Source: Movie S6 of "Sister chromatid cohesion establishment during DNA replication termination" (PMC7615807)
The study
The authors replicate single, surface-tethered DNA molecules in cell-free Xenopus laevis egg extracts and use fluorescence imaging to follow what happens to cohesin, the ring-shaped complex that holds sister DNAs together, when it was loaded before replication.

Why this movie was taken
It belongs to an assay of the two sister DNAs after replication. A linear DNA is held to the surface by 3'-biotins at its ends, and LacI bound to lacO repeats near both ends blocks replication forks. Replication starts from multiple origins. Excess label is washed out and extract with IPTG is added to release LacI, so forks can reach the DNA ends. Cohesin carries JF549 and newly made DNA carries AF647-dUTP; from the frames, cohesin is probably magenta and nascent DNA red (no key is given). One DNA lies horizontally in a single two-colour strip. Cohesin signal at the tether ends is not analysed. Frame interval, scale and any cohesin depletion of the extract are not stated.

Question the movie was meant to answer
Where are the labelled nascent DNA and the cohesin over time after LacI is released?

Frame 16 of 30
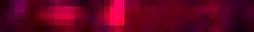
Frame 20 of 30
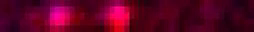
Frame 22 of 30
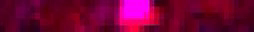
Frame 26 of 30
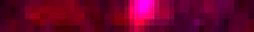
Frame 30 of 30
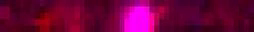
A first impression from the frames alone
Two separate cohesin sites merge within one frame step. Seen: left cohesin flares in frame 21 with almost no nascent DNA visible beside it. In frame 22 it is gone, and interior cohesin is far broader and brighter and stays bright in most later frames. Inference: a cohesin held on one arm about 0.3 of the span away was swept into the other site when a restraint failed. If so, one replicated molecule had two separable cohesin-bearing sites, of which at least the left one was not fixed. Loss of the left signal coinciding with an interior flare is the main alternative.

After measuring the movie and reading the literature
Left cohesin spot joins the interior spot
On one replicated DNA molecule, between two consecutive images, the left cohesin spot vanishes and the interior spot brightens and shifts, which the authors already plot and explain as loose copied DNA springing inward and taking its cohesin along.

What cannot be tested comes first. One molecule in one colour of cohesin, imaged too slowly to catch transit, cannot show that the complexes arriving at the interior are those that left. Summed brightness does not settle it either: it goes from 3894 to 4595 across the step, but the interior is saturated, later frames range from 1127 to 5311, and the footage is denoised.

The event itself is real (1 of 1). Left cohesin falls to background in frame 22, and all nine later frames are below all seventeen earlier ones. Interior cohesin rises at the same moment, exceeding every earlier frame in eight of nine, doubles in width for one frame and settles about 20 px to the right. No splice or drift explains it.

The assay gives a simple reason. Each copied sister is tethered at one end only, so once the last fork runs off, its other end recoils. I think the left sister recoiled and took its cohesin to the right sister, which had collapsed around frame 4. The authors' separated AF647 panel shows the interior DNA shifting right at the same step, and they place an arrowhead there. I give this 0.85. Counting against it, left nascent DNA was already faint in frame 21, as the first reader said, so cohesin and DNA are not seen to leave the left in one clean step; the movie's own red channel cannot help because magenta feeds it. The right-end cohesin also vanished around frame 5 with no interior gain, so loss without transfer is possible here. And in none of three further molecules in fig. S13B could I see a clear one-step merger.

The paper reports the event. Fig. 3E plots this molecule, arrows both cohesins, and its cartoon brings the two rings together as 'Cohesin moving with both collapsed sister DNAs'. The text cites this movie and counts 73-85% of cohesins with collapsed DNA, while S13D shows cohesin that stays behind. One-step change is unremarkable at 60-90 s per frame; DNA in Movie S5 also rearranges between single frames.

The nearest other work opened, PMC6881171, shows purified cohesin bridges sliding when one DNA is pulled. All that remains as new is why the left end paused for about ten frames. Cohesin may have held it, but a late fork or surface sticking would look the same. Restraint failure is therefore untested, and the first reader's interpretation only partly supported.

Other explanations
(1) Left cohesin leaves or bleaches as the interior brightens: about 0.09. For: loss without gain occurs at the right end at f4-5, brightness flickers, balance unproven. Against: the interior also moves about 20 px and broadens at that very frame. (2) Splice, drift or misregistration: about 0.01; end background unchanged. (3) Fusion of cohesin clusters without DNA collapse: about 0.03; no approach seen over f14-21. (4) Other, including a third DNA rearrangement: about 0.02. Not exclusive of the best explanation: focus, flicker or saturation changing the brightness; cohesin carried on one sister only, which the authors correct for statistically.

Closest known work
PMC7615807 (source, opened): same molecule, event and explanation; nothing left as new except the untested pause of the left end. PMC6881171 (passages opened): intermolecular cohesin bridges slide when one DNA is pulled; differs in purified proteins, trap force, no replication. PMC7875533 (passages opened): two cohesin clusters on one DNA merge (n=18); similar look, but condensation on unreplicated DNA. PMC4929932, PMC7619401: abstracts only; cohesin pushed by transcription, and helicase passage through rings; no sister collapse.

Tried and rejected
Intensity conservation as proof of transfer: not decisive. Red display channel as independent proof that left DNA departed in f22: rejected because magenta feeds red. My first claim that the reader misjudged left nascent DNA in f21: withdrawn after enlarging Fig. 3E. Anticorrelated exchange between the sites in f5-21: r=0.04. Transit intermediate: weak bump at x about 100 in f22 (60 against about 30), near noise. Splice or drift: no background shift. Repeats in fig. S13B: 0 of 3 clear.

